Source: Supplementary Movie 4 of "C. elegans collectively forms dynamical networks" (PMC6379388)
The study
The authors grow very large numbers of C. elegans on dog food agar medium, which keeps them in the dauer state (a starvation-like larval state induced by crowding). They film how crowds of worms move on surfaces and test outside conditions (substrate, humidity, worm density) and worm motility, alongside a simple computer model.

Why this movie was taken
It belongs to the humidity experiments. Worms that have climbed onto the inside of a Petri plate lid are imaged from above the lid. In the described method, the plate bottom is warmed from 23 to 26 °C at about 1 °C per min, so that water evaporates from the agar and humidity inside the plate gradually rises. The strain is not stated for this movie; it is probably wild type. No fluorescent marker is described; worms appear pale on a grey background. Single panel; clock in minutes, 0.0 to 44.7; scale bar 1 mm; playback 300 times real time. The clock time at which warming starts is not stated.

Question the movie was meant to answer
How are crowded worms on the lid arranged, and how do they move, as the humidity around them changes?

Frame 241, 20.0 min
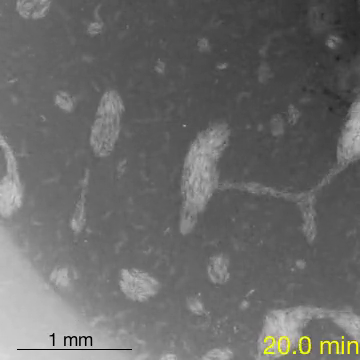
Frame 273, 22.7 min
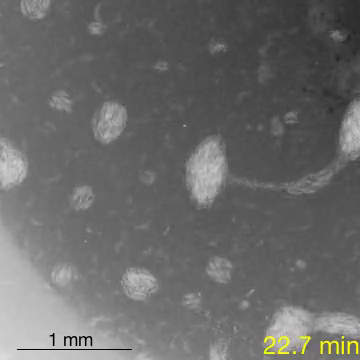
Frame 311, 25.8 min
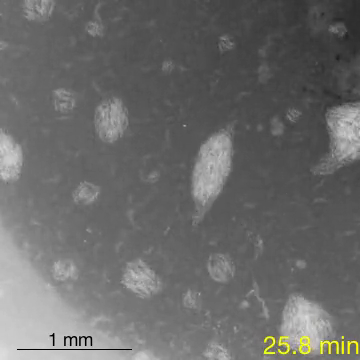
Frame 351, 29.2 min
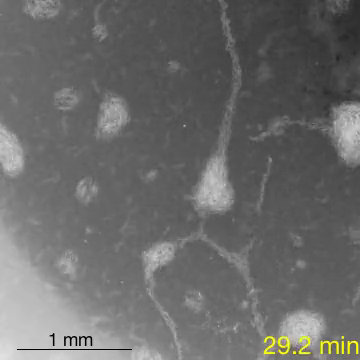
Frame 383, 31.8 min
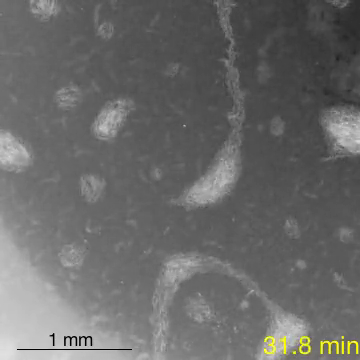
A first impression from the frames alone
The radial burst follows the arrival of a loose file of worms, so contact or a small local change may have triggered it. Seen: a strand shed from the right-hand arm travels to the lower clumps, and at 25.5-25.8 min its pieces lie beside the compact lower-right aggregate. Within about a minute that aggregate bristles with radiating arms (frame 322). It is round again by about 28.0 min. Neighbouring aggregates do not burst. The notes call the trigger local but do not connect it with the arriving file. Known: the authors report that light-activated worms make bundles branch and collapse. Inference: arriving worms may have broken the edge film, or mechanically aroused the worms inside, so that an arousal wave spread through the clump. This would be a crowd-level response much larger than its trigger. It is one event, and the contact itself is not resolved in these frames.

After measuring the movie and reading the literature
Worm clumps can tighten and burst after contact
A quiet clump of crowded dauer worms tightened and burst into radiating arms about half a minute after a thin file of worms ran into it; on one other plate, seven of seven clumps followed burst within about 45 seconds of arms arriving, yet at least eight other contacts did nothing.

Whether contact causes the burst cannot be decided from these films: nobody delivered a contact, humidity at the lid was not measured, and no chance test on contact timing was run. What can be settled is the sequence. In Movie 4 a file of worms touched the lower-right clump at frame 313 and was absorbed by 316. The clump then tightened and brightened, raised a point on the same general side, and at frame 320 burst all round its visible edge, about 35 s after contact. The picture is steady and no other burst is detected after frame 80. This is one event; at least six other contacts in the movie were harmless, the clump was already slowly shrinking, and its lower edge is hidden.

Movie 3, a wild-type plate, shows that bursts recur. In its first wave, seven of seven clumps followed burst within about 45 s of an arm or file reaching or nearly reaching them. In the second wave, a large round clump and three small ones that no file was seen to reach stayed whole. In one long clump the disturbance crossed 6.1 mm in at most about 15 s, roughly five times crawling speed, so arriving worms did not simply push through. Against this, four starts had no visible contact, one clump sat joined to an active arm for 130 s first, another touched in the third wave had not burst 45 s later, and in the first wave arms were so common that contact and timing are confounded.

The modest reading is that some clumps become receptive and contact is one frequent trigger. The relay may be worms arousing worms or a water film contracting and breaking; tightening first fits both. A mec-4 touch-mutant plate gave no burst (0.7% of boxes at most against 18.7%), but it is one plate with lower contrast and different motility, so it is only a lead.

I found no description of these bursts in the text read, Fig. 2, Supplementary Figures 1-2 or the review file. The nearest relatives opened are the source's own light-driven collapse and touch-responsive towers summarised in a 2025 review. New, as far as found, are unforced bursts, prior tightening and staggered spread. The decisive test is a delivered touch or file against untouched matched clumps at measured, fixed humidity, in wild type, mec-4 and rescue, at 1 s or faster.

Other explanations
1. Chance or unseen trigger for the one Movie 4 burst: about 0.4. For: at least six harmless contacts, hidden lower edge, shrinking already under way. Against: only burst after frame 80, and fast tightening starts 3-4 frames after contact. 2. Water-film mechanics (film thins or ruptures, capillary tightening, then release) as the relay: about 0.25 in either movie. For: tightening precedes bursting; the front beats crawling; the paper ascribes cohesion to surface tension. Against: separate clumps wait, and worms stream out in long files; humidity not measured. 3. Changing humidity, temperature, vibration: about 0.1 alone for Movie 4 (neighbours unaffected), about 0.25 as the sole driver in Movie 3. For: three waves at about 17-21, 27 and 33 min, two beginning at the food lump. Against: spread is staggered over minutes and untouched clumps in wave 2 stay whole. 4. Alarm chemical: not excluded. 5. Video artefact: under 0.02. Rivals overlap and concern different movies, so they do not sum to one.

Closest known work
PMC6379388 (source, opened): light activation of mechanosensory neurons makes bundles branch, collapse and recover; similar look, but imposed on all worms at once. PMC12665682 (2025 review, opened at passages): nearest touch-related relative; it reports that towers (Perez et al. 2025, original not opened) respond to touch, extend arms to objects and disperse. Left as new relative to both: bursts without imposed light, tightening before bursting, and staggered spread among lid clumps. Contact as cause is not established. PMC6522220, PMC4445038 and PMC10523214: search openings only, related aggregation or blob work, no such burst seen there. Fast untangling of blackworm blobs is a recalled lead, not retrieved or tested.

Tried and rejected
Frame jump, drift or focus (rejected). Contact sufficient (rejected: at least 8 contacts with no prompt burst). Contact necessary (not supported: 4 starts with no seen contact). Detector on Movie 4 is not selective before frame 80 (fast network). Onset map too coarse for a clean speed, so only a bound from one clump. Weak scattered detector hits in mec-4 were checked around the strongest (1389-1413): smooth bundles, no burst. Not run: blind contact scoring, shuffle test, full-rate Movie 3 (decoded every fifth frame), Movie 7 comparison.

